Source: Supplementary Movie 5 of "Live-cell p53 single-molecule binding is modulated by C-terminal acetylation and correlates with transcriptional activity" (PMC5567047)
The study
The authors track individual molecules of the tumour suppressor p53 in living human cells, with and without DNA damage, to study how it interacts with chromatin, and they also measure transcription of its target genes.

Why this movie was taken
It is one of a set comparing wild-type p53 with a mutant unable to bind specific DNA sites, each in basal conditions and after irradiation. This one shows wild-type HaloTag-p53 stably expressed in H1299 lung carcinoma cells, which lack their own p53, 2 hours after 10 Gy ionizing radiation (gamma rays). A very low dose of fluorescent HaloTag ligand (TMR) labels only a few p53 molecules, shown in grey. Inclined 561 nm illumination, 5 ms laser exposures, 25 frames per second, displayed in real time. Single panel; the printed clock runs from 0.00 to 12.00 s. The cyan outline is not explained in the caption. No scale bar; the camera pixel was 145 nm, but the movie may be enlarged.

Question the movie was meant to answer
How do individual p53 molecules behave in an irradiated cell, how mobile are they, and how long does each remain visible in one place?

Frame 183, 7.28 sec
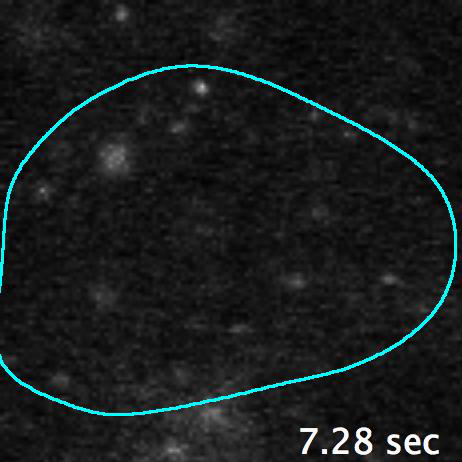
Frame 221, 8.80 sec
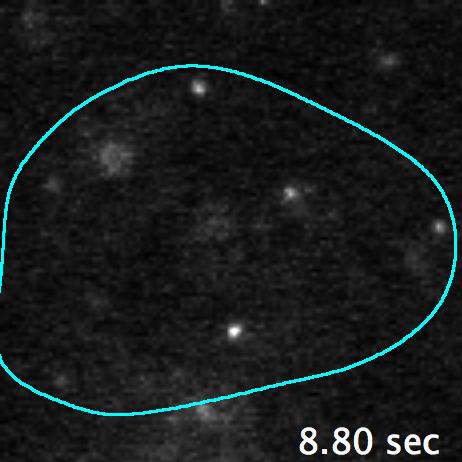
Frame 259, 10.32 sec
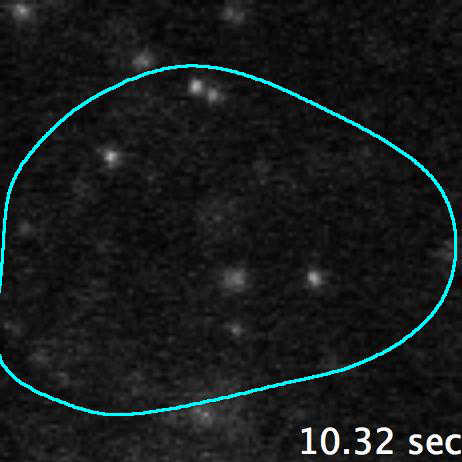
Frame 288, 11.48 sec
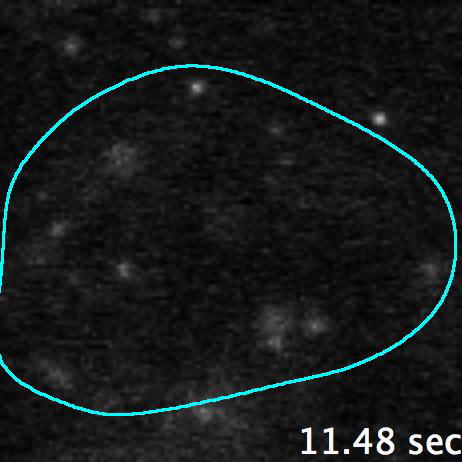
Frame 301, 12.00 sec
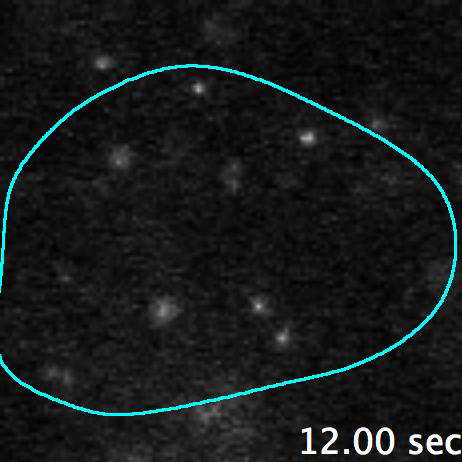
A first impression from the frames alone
A p53 signal changes focus repeatedly while staying nearly fixed sideways. Seen: the signal is a disc at 7.20 s, tighter at 7.52 s, broad at 8.20 to 8.56 s, compact near 10.28 s, broad at 10.60 s, compact at 10.96 to 11.28 s and broad at 11.48 s, all in nearly one place. It is lost at 11.76 s and then returns. The nuclear-edge spot stays sharp throughout, so whole-field focus drift is a poor explanation. Inference: p53 may ride chromatin that moves more along depth than sideways, for example near the upper or lower nuclear surface where the envelope fluctuates, or it may explore a vertical pocket. The lateral jitter of in-focus spots would miss this motion.

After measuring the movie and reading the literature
One p53 spot wanders through focus
In one irradiated cell, one fluorescent p53 spot swings between blurred and sharper while its neighbours stay sharp; the blur suggests it moves about a third of a micrometre in depth, but whether that really exceeds its sideways motion cannot be settled from one spot without a measured lens calibration.

What could not be tested comes first. There is no measured through-focus calibration, no DNA or lamina marker, and this is one spot in one cell. Excess motion in depth and its cause therefore cannot be established here.

The sighting itself is real. A p53 signal switches on in one frame at 7.20 s, already blurred. Its width runs 9.6, 13.1, 6.3, 9.2, 6.8, then 10.5 display pixels. When broad it is a flat-topped disc, as a defocused point should be. Two other spots stay sharp at the same moments, so the microscope did not drift. "Nearly fixed sideways" is loose: it ranges 8.5-13 pixels in x and shifts clearly near 11.4 s.

Blur exaggerates depth motion. Simulated lenses matched to the sharp edge spot give a depth range of 0.34-0.37 um, against 0.25-0.39 um sideways. By range the two are similar. Other measurements lean the first reader's way. Depth spread exceeds lateral spread in all 8 model-and-window comparisons, by 1.57-1.71 before 11.4 s and 1.23-1.33 overall. Before 11.4 s, lateral motion levels off after about 0.4 s while depth keeps drifting, reaching 3-5 times the lateral mean-square displacement at 1.6 s. Simulated isotropic motion gives such ratios with probability 0.009-0.097 in that window, and 0.077-0.258 over the full record, without correcting for having picked this spot because its focus changed. I read this as depth motion probable, preferential depth motion unproven.

The light also doubles when the spot is broad. One moving emitter alone does not explain that. Uneven inclined illumination, two dyes on a complex, or two neighbouring molecules could. Disc-plus-core fits are slightly better than a single Gaussian in 7 of 10 phases, but the parts change smoothly instead of switching. I put one moving complex with ordinary confined motion at about 70%, several emitters at 18%, and preferential depth motion at 12%.

No clear repeat was found in 5 of 5 other movies opened, with 16 candidates viewed. That gives no support for a general property of p53, irradiated or not.

The paper tracks p53 in two dimensions. Its figure for this experiment, Supplementary Fig. 3, plots displacements and residence times only; the Methods use a 1.5 um observation slice. The nearest opened paper tracked NuRD and enhancers in calibrated 3D. What is left as new is one uncalibrated p53 example. Measured astigmatic or double-helix tracking of many bound p53 molecules would decide.

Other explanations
(1) Two or more emitters at nearly one lateral place but different depths (~18%). For: flux near 30,000 or 60,000 and correlated with width; disc-plus-core templates fit slightly better than one Gaussian in 7 of 10 phases (the disc template came from this spot); a nearby spot (205,267) shows a dim narrow signal under a bright broad one with sharp switching; late x shift. Against: onset at full level in one frame; over frames 240-258 core rises and disc falls smoothly, not in steps. (2) Motion preferentially along depth, e.g. at a nuclear surface (~12%). For: 8 of 8 ratios above 1 and the pre-11.4 s MSD. Against: full-record P 0.08-0.26, selection, uncalibrated PSF; nuclear-surface cause wholly untested. (3) Whole-field focus drift (<2%): two reference spots stay sharp. (4) Motion blur (<1%): 5 ms exposure, round flat disc. (5) Display nonlinearity (<3%): noise variance keeps rising with mean; no saturation, but the AVI is compressed. (6) Particle above or below the nucleus: not testable here.

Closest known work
Nearest opened: PMC10643137 (passages): calibrated double-helix 3D tracking of single NuRD molecules and enhancer loci in live cells. Same: single chromatin-associated molecules followed in depth. Differs: other protein, true z; the passages read do not compare axial with lateral motion. PMC4640500 (passages): glucocorticoid receptor; sigma(z)=sigma0*sqrt(1+(z/DOF)^2), wide spots discarded. Same: width as depth; differs: no depth tracks. PMC10575952 (passages): p53 searching chromatin, inclined illumination; no axial tracking in passages read. PMC10338514 (abstract only): nuclear shape fluctuations in late G2/prophase. Left as new: only one p53 spot with a visible focus excursion, and a weak, uncalibrated hint of excess depth motion.

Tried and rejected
Enlargement from interpolation periodicity: only 8-px block harmonics, so scale is assumed (29-37 nm per display px). Depth in unknown units d replaced by simulated PSFs; the a check formula gives DOF ~0.19 um for sigma0 132 nm, agreeing, but that paper's measured 750 nm (wider PSF) would give a much larger range. Two-template test: not decisive. Compressive display: not supported. My first draft called the motion roughly isotropic and the interpretation unsupported; the MSD and null simulation made that too strong. Automated repeat search was contaminated by crossings and was backed by eye checks.

